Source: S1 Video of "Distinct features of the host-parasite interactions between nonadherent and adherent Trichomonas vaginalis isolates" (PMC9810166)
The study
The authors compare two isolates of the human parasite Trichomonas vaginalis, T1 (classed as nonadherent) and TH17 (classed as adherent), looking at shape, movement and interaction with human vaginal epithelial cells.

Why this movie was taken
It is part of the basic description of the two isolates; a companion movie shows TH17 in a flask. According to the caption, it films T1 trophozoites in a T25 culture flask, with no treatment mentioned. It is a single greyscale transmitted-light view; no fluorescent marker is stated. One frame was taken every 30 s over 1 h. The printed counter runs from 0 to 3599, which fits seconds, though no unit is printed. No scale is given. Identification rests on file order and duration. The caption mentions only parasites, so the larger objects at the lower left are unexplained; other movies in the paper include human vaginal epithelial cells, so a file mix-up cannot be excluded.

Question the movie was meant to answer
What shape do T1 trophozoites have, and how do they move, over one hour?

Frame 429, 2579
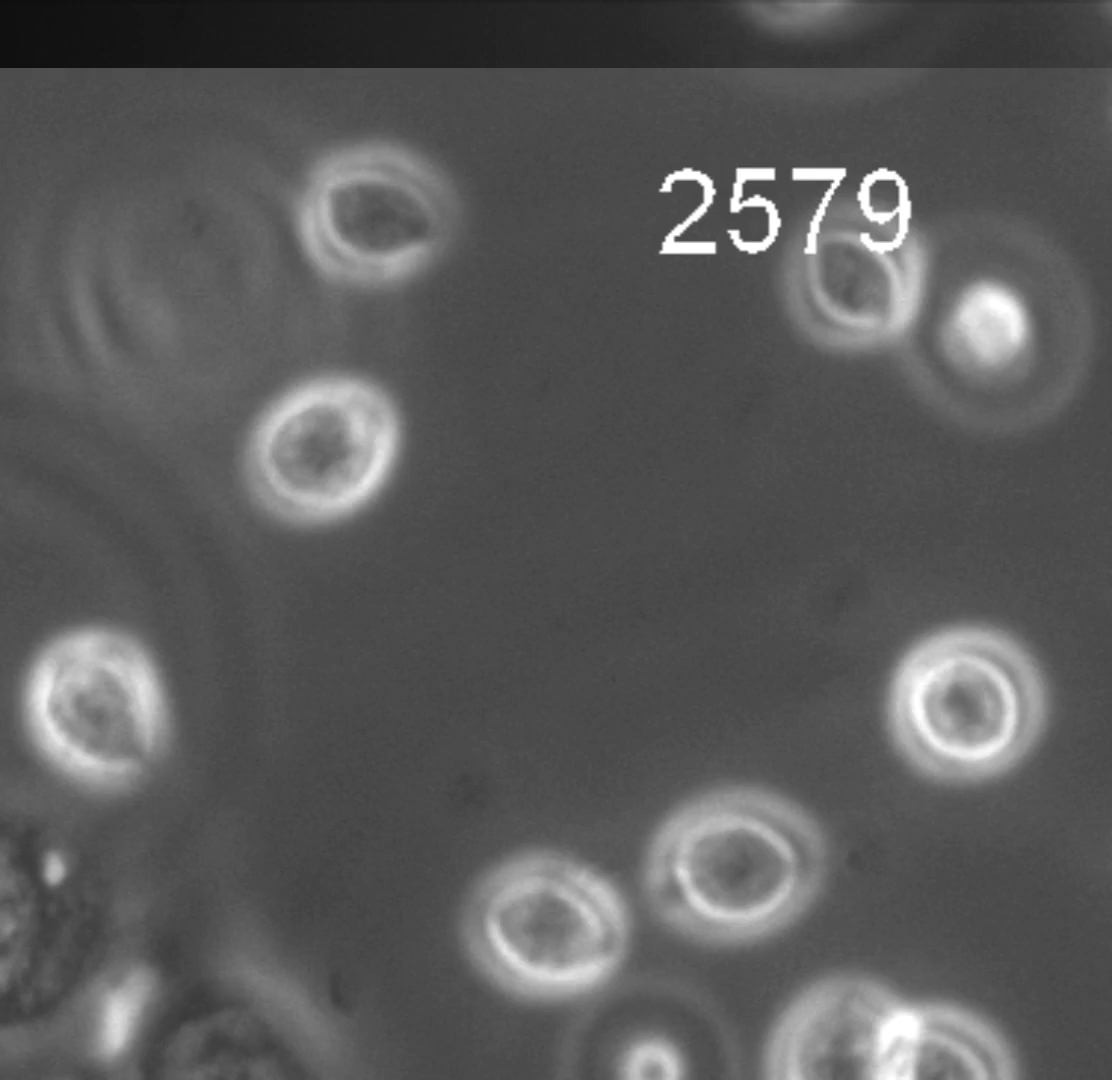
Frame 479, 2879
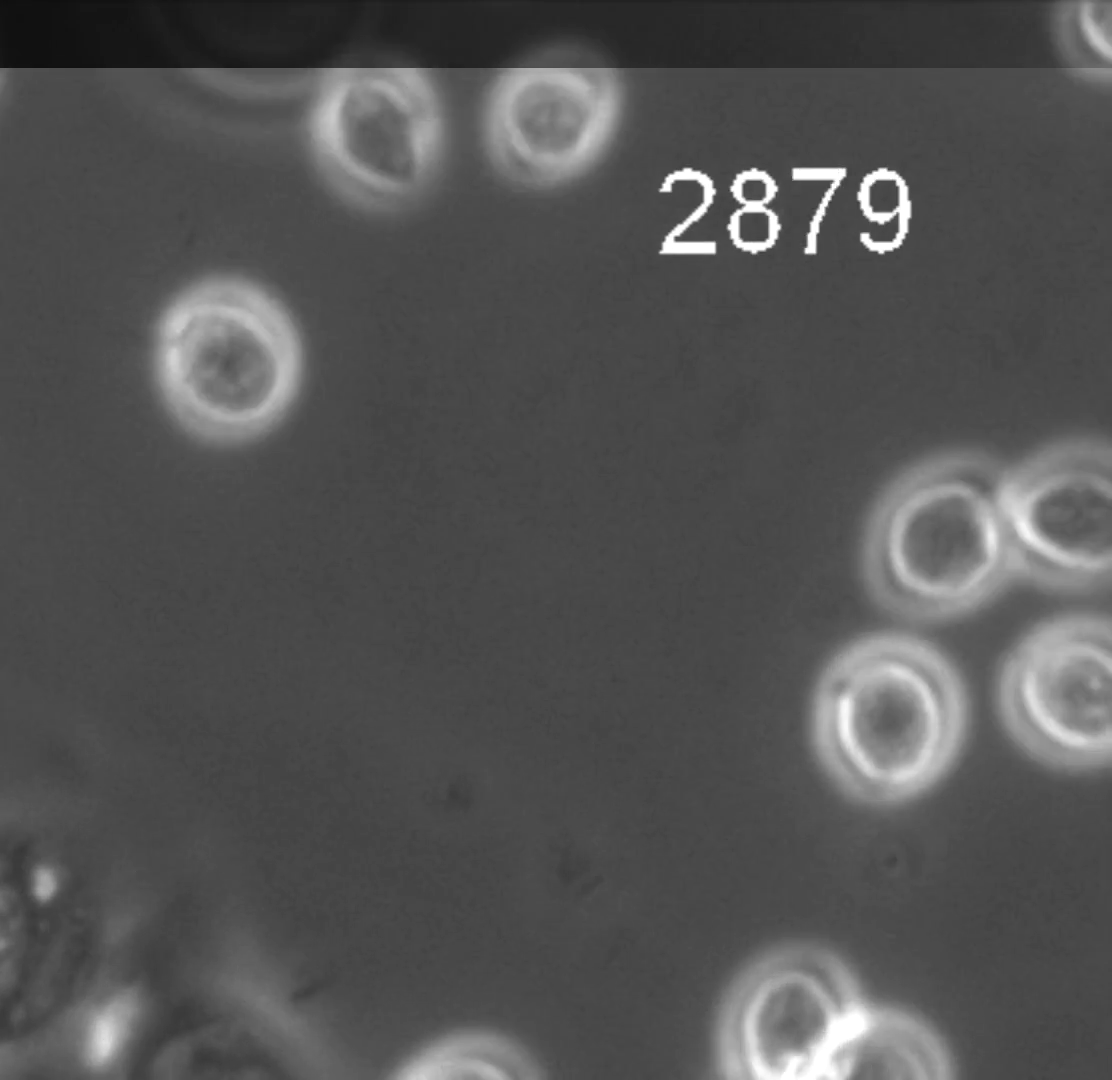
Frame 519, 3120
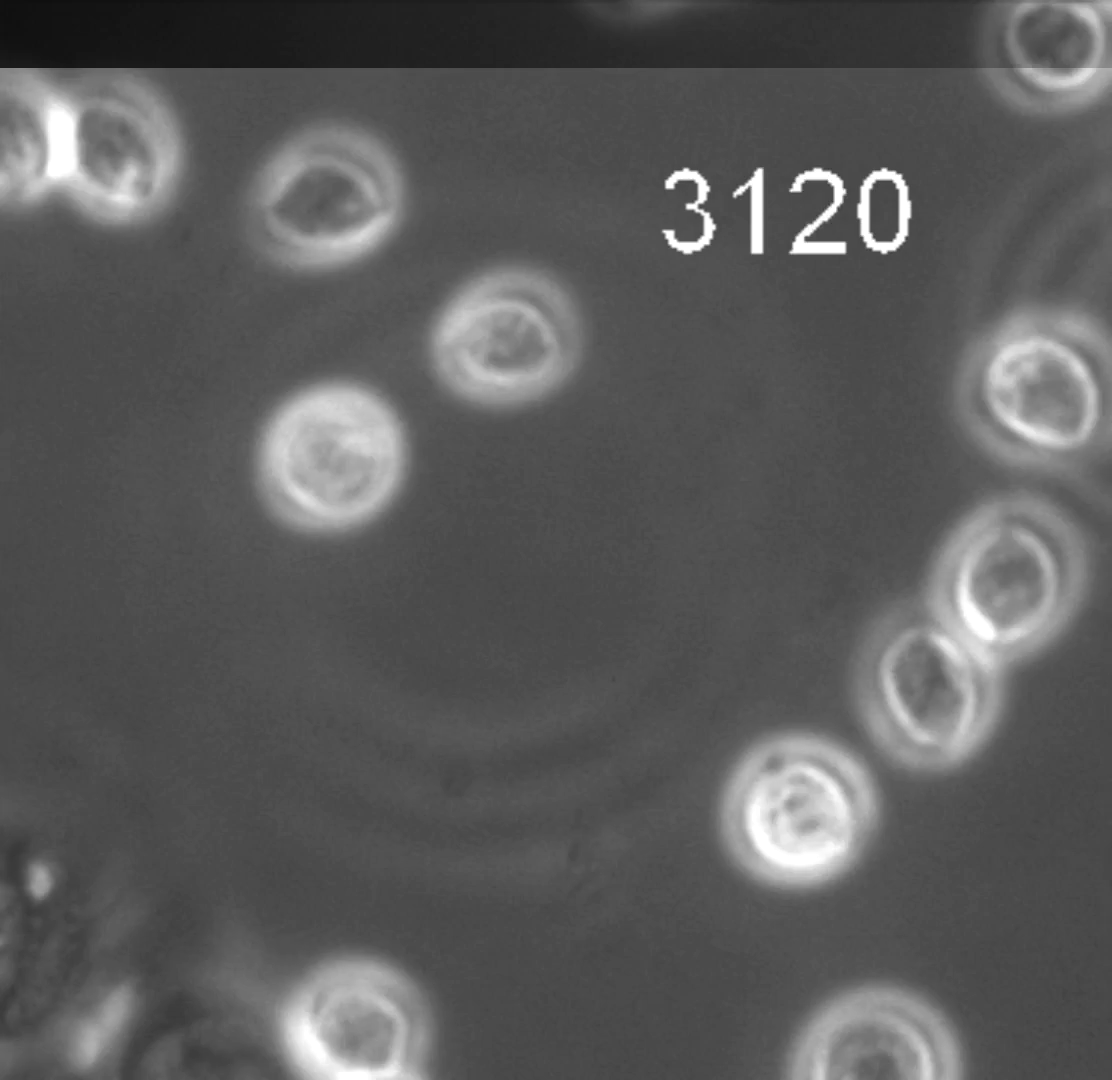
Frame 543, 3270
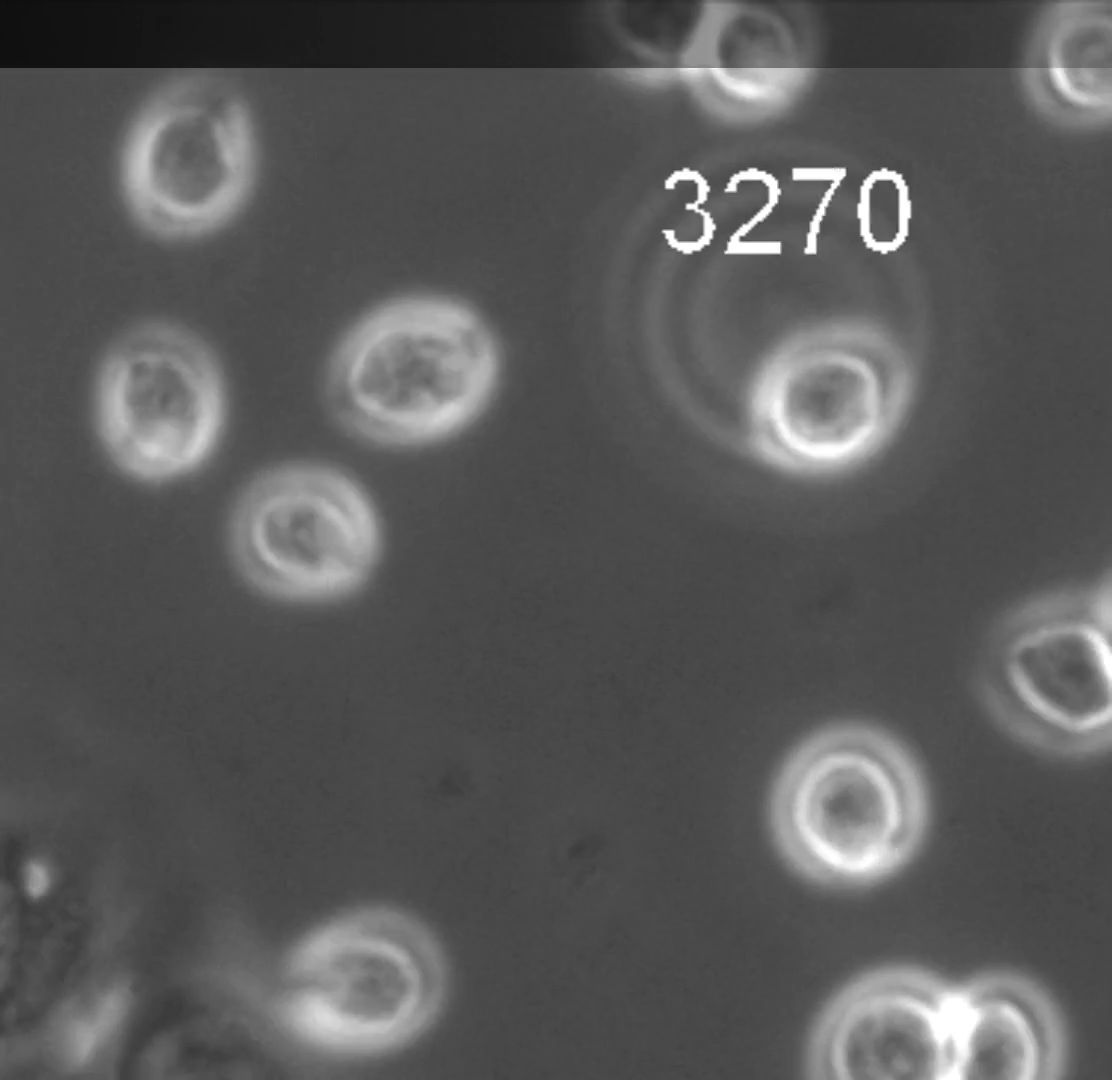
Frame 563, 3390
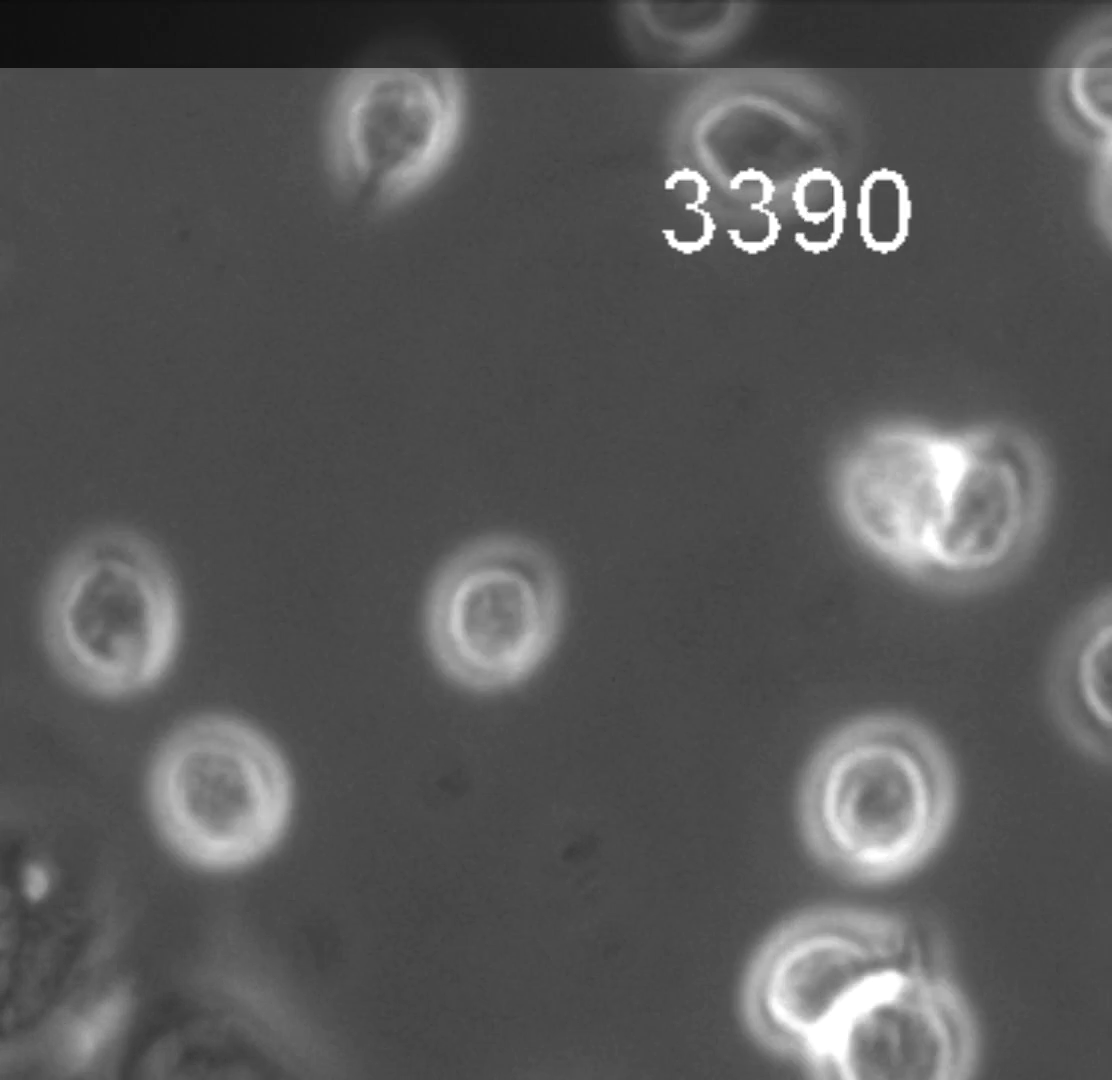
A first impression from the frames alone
A few contacts last about five minutes in a field where most release within one or two. Seen: a bright-seamed neighbour is present at this site in every sampled frame over three spans (2340-2640, 2760-3060, 3270-3599). Elsewhere pairs, trios and the six-cell clump usually dissolve within a minute or two. Partner identity across the gaps is uncertain. Established: T1 is classed as nonadherent, and poorly adherent strains generally do not clump. Inference: contact lifetimes may come from two populations, through uneven surface adhesins, flagellar entanglement, membrane tethers or unfinished cytokinesis.

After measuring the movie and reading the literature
One nearly still parasite keeps neighbours for minutes
In one film of a parasite strain known for not sticking, most touching pairs separated within about a minute, but a single nearly stationary cell had neighbours beside it for about five minutes in at least two contacts; whether they were stuck, tangled or simply slow was not tested.

What could not be tested comes first. At 30 s sampling, with no labels and only one T1 flask film, neither partner identity nor the cause of long contacts can be proved.

T1 trophozoites are described as free swimmers that form no clusters on host cells. Here they jostle on the flask bottom and touch often. After removing repeated frames, 110 distinct images remain. Away from the site of interest, 0 of 104 tracked contacts spanned 10 samples; the longest had 8. The chance of ending is flat, near 45% per sample, and one exponential is enough.

At the lower edge sits one large, nearly still cell, 12 px per sample by a fit that is biased low, against about 40 for tracked cells. Until about 2300 s its neighbours mostly changed every one to three samples, although a small object overlapped the edge cell for about 200 s much earlier. Then came two long contacts, about 360 and 300 s, with the partner apparently exchanged between them. A third stretch of about 390 s is either one partner circling the hub or two in turn. So 2, perhaps 3, of 8-9 hub contacts were long.

Are there two kinds of contact? Adding the hub favours two exponentials if the third stretch is one contact (p 0.007), but not clearly if it is two (p 0.08). Both values flatter the claim: the site was chosen after the fact, its contacts share one cell, and they were scored by eye while the others suffer tracking breaks. Elsewhere, contact does not slow cells, and less mobile pairs stay together longer. Contacts also lasted somewhat longer later in the film away from the hub, so the hub may not be special.

Low motility of both cells is the simplest account, about 50%. A walk model shows that a still hub alone is not enough (0.3% long contacts); the visitor must be slow too (18%). Slow cells with little or no contact do occur. Against this, one visitor seemed to arrive, and one to leave, with a large step. Dark filaments, probably flagella or undulating membrane, lie at the seam in two of three stretches but are not evident in most of the first, and short contacts were not scored for comparison. The bright seam is only overlapping halos.

The passages and figures examined do not report T1-T1 contact times. The nearest statement is that anchored TH17 cells interact with passing cells by flagella (S6). Fixed-cell studies show flagellar links, cytonemes and fragile clusters. What is left as new is a small lifetime count at one cell.

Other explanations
1. Flagellar or undulating-membrane contact or entanglement (about 20%). For: dark filaments at the end of the seam in u82, u85-86, u90-94 and u101-109, i.e. 2 of 3 spans. Against: not evident in u74-u80 of span 1; short contacts were not scored for filaments, so there is no control.
2. Adhesion, tether or cytoneme specific to this hub (about 15%). For: adding hub contacts favours two exponentials (bootstrap p 0.007) if span 3 is one contact and spans are taken at their longest. Against: p 0.08 if span 3 is split and spans are taken shorter; the site was picked after seeing it, its contacts share one cell and so are not independent, and scoring differed from the rest; the same hub released partners in 1-3 samples before u72; the partner of span 3 moves round the hub rather than staying put; no tether is resolved.
3. Partners swapped unseen or hidden by the frame edge (about 12%). Steady seam angle argues against it in spans 1 and 2; open for span 3.
4. Unfinished cytokinesis (under 3%). Against: neighbours change and move apart at the hub.
The bright seam is not evidence of adhesion: it appears where two phase-contrast halos overlap, in short contacts too.

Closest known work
Nearest: PMC9810166 (source, opened). Same: T. vaginalis, an anchored cell meeting passing cells, diverse T1 motility. Differs: the anchored cell is TH17 on host cells, and no contact lifetimes are given.
PMC10747464 (opened, passages): clusters and monolayers on a flask bottom without host cells; cluster attachments are fragile and flagella touch neighbours. Differs: no lifetimes in the passages read.
PMC8630684 (opened, passages): cells can connect by flagellar extra-axonemal structures. Differs: fixed cells.
PMC10270686 (opened, passages): cytonemes connect parasites in clumps; poorly adherent strains generally do not clump. Differs: clumps of about 5 or more, no pair lifetimes.
Left as new: only a lifetime count for T1 pair contacts, with 2-3 long ones at one nearly still cell. No paper with pair-contact lifetimes was found in 5 searches.

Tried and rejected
Automatic contact detection missed cells cut by the lower edge; the hub was scored with a circle fit plus seam angle and by eye. Repeated frames removed. Drift up to about 25 px at the static corner over most of the film is small per sample; the last corner values are unreliable because that corner blurs. Field-wide slowing: none, median step 41, 48, 44 px by thirds. But contact continuation away from the hub rises 0.47, 0.61, 0.65 (untested for significance), which goes against a hub-only account. Rejected: two exponentials away from the hub; cytokinesis; bright seam as a sign of adhesion. Not done: filament scoring in short contacts, and partner speed before and after every contact.

